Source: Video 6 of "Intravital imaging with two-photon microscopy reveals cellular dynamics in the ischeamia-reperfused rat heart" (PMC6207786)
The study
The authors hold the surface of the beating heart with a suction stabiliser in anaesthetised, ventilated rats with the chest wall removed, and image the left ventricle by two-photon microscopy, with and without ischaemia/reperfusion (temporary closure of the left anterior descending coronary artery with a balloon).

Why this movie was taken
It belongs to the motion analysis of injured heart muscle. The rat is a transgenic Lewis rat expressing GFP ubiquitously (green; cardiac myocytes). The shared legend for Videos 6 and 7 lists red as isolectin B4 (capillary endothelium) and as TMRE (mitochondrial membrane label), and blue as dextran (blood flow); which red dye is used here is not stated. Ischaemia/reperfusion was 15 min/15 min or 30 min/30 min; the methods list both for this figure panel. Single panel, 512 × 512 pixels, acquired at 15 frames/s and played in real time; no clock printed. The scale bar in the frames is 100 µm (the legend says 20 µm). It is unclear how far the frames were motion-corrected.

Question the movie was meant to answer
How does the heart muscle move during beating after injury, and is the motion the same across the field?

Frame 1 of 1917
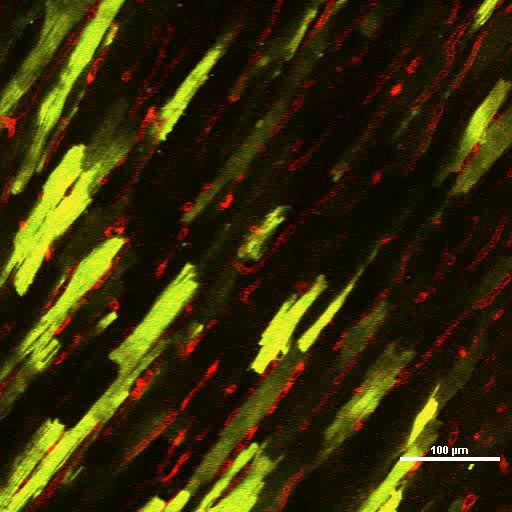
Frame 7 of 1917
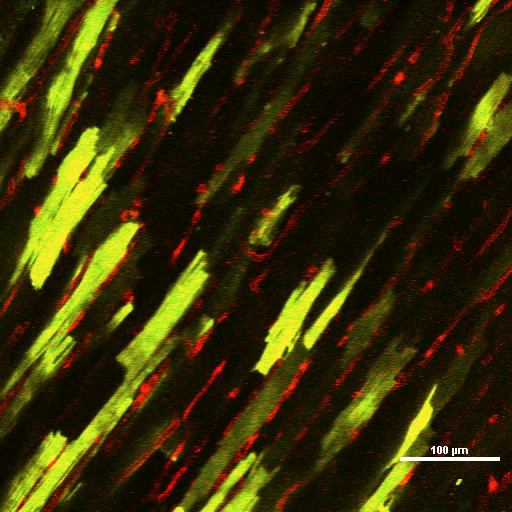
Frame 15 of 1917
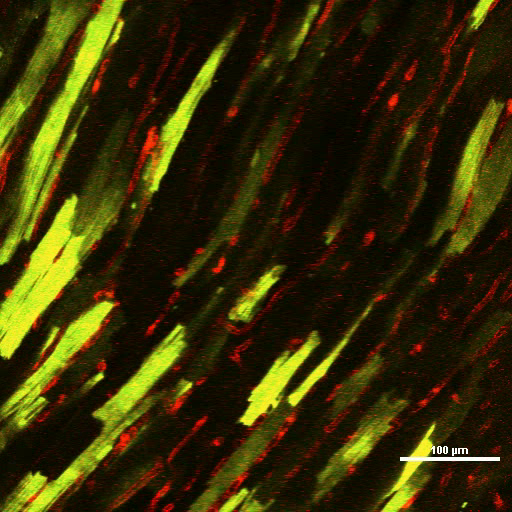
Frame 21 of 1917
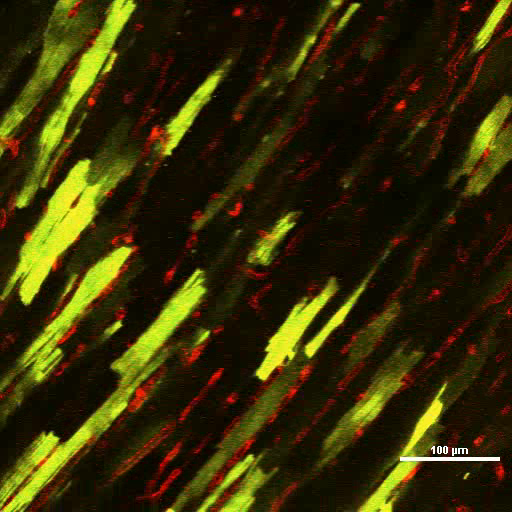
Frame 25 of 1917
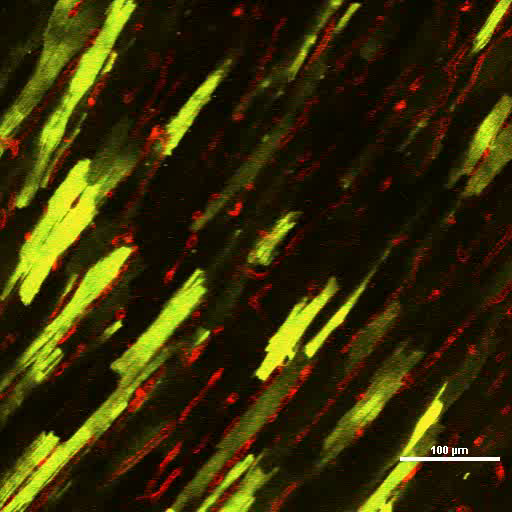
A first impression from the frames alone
Injured myocardium moves almost as one sheet, so large motion may hide little local contraction. All regions make large excursions, yet the earlier tracking found only about 15 µm difference across about 450 µm, a strain of a few per cent. Myocyte lengths agree to within about 5-10% when equivalent scan phases are compared. Active ventricular muscle is known to shorten by more than a few per cent. Either little active shortening occurs in this layer (stunning, or restraint by suction), or the shortening is small at the sampled times. Displacement alone cannot separate a contracting cell from a passenger.

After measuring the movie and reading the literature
Injured heart muscle mostly moves, stretching little
In one field of one injured rat heart the muscle surface swings about 80 µm with each beat, but once scanning distortion and breathing are modelled its fibres change length by only about 6% overall, and no opposite-phase motion of bright (GFP-positive) and dark muscle was detected.

The question is whether injured muscle that visibly swings with every beat is contracting or being carried. Everything below rests on one movie; no normal heart could be measured the same way, and no ECG or sarcomere length is available.

The movie has 274 distinct source frames. Each image row is exposed at a different moment of the beat, so I gave every row its own time. Displacements from 20 row strips then fell on one similar waveform of 3.75 frames, about 240 beats per minute at 15 frames/s: a sudden jump of about 75 px, then a slower return. The sheet-like motion is real.

Single frames mislead about strain. Tissue moves during the scan, so frame-by-frame fits give fibre stretch from -4% to +20%, and short segments seem to lengthen by up to 60%. Simple cardiac folding was also wrong, because four beats lock to one breath. A joint heart and breathing model gives field-scale fibre strain of about 6% (5.7-6.8% at duty 0.9-1.0), cross-fibre about 2%. Injected shortening of 12% and 18% came back as 11.7% and 17.3%, and none as 0.1%. Two cautions: a duty of 0.8, which the residual hardly excludes, gives 9-10%; and strain is uneven, 5.3-5.9% in the upper half against 6.8-7.8% in the lower.

The paper reports, from this movie, stronger contraction of GFP-positive areas and opposite phases. I did not find opposite phases: same-row bright and dark segments correlate in 9 of 9 row bands, slope 0.97 (46 bright, 365 dark). Some published red and blue zones are horizontal bands, as scan distortion would give (inference). But the evidence has limits. Shared scan distortion inflates the agreement, bright-dark scatter reaches 4%, and bright patches stretch slightly more horizontally (5.2 vs 4.7%). The equal field fits (5.7 vs 5.7%) cannot see alternation between neighbouring cells. I did not inject an antiphase signal to test sensitivity.

Why strain is low is open. ECG-synchronised mouse sarcomeres shorten about 15% in health and about 8% after infarction, so 6% resembles injured muscle; suction restraint could do the same. Videos 2, 5 and most of 8 failed as controls; 33 ischaemic frames of Video 8 gave about 3%. Whether the fast lengthening is systolic bulging or relaxation is unknown.

So the first reader's observation holds and is now measured by phase. Missed sampling times are an unlikely cause; stunning or restraint remains undecided. Reduced shortening in injured muscle is known; what remains new is the lack of detected antiphase in this movie.

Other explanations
1) Suction restraint keeps strain low in any heart. For: tissue is held to glass. Against: an 80 µm in-plane swing shows it is not locked. Untested; about 35%, can coexist with injury.
2) Normal shortening missed by sampling. Against: all phases are covered and 12-18% injected is recovered. For: scan duty is not given by the file and 0.8 would give 9-10%. About 10%.
3) Bright cells contract while dark cells stretch (the paper's reading). Against: same-row segments agree in 9 of 9 bands, pooled slope 0.97. For: bright patches have slightly larger raw and horizontal stretch; shared scan distortion inflates the agreement; bright-dark SD of up to 4% leaves room; the 5.7% vs 5.7% field fits cannot see cell-scale antiphase because both sets of patches interleave in the same sheet. Small antiphase not excluded; about 20%.
4) The fast fibre lengthening with the jerk is systolic bulging rather than relaxation. Undecidable without ECG; about 40%.
5) Tracking or fitting artefact. Against: bootstrap SD 0.25, null injection 0.1%. For: residual 2.7 px, and an earlier local map was an artefact. About 10%.

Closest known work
Nearest opened: PMC9424828 (passages): mouse, ECG-synchronised two-photon; sarcomere shortening about 15% healthy, about 8% infarcted. Same: reduced shortening in injured muscle in vivo. Different: direct sarcomere measure, mouse, infarct model. PMC6207786 (source, opened): same movie; reports stronger, antiphase GFP+ motion; no row-time correction in the text read. PMC6079295 (passages): mouse; row segments assigned cardiac and respiratory phase; about 32 µm in-plane displacement per axis; same gating idea, no injury in the passages read. PMC13057215, PMC9579492, PMC7187339, PMC4428079: abstracts only. Left as new: for this one movie, a row-timed field strain of about 6% and no detected antiphase between bright and dark muscle.

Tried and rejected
Cardiac-only fold with local strain maps: 10-15% horizontal bands with high split-half agreement, but respiration was aliased into rows by beat/breath locking; replaced by a joint cardiac + respiratory model. First fibre angle (37 deg) was an axis-order error, corrected to 53 deg. Frame-by-frame affine strain: scan distortion. Video 5 fold, Video 2 strips, Video 8 baseline/reperfusion gating: unusable. First Video 8 run printed only frame counts. Using equal GFP-high and GFP-low field fits as proof against cell-scale antiphase: withdrawn, since interleaved patches share one mean strain.

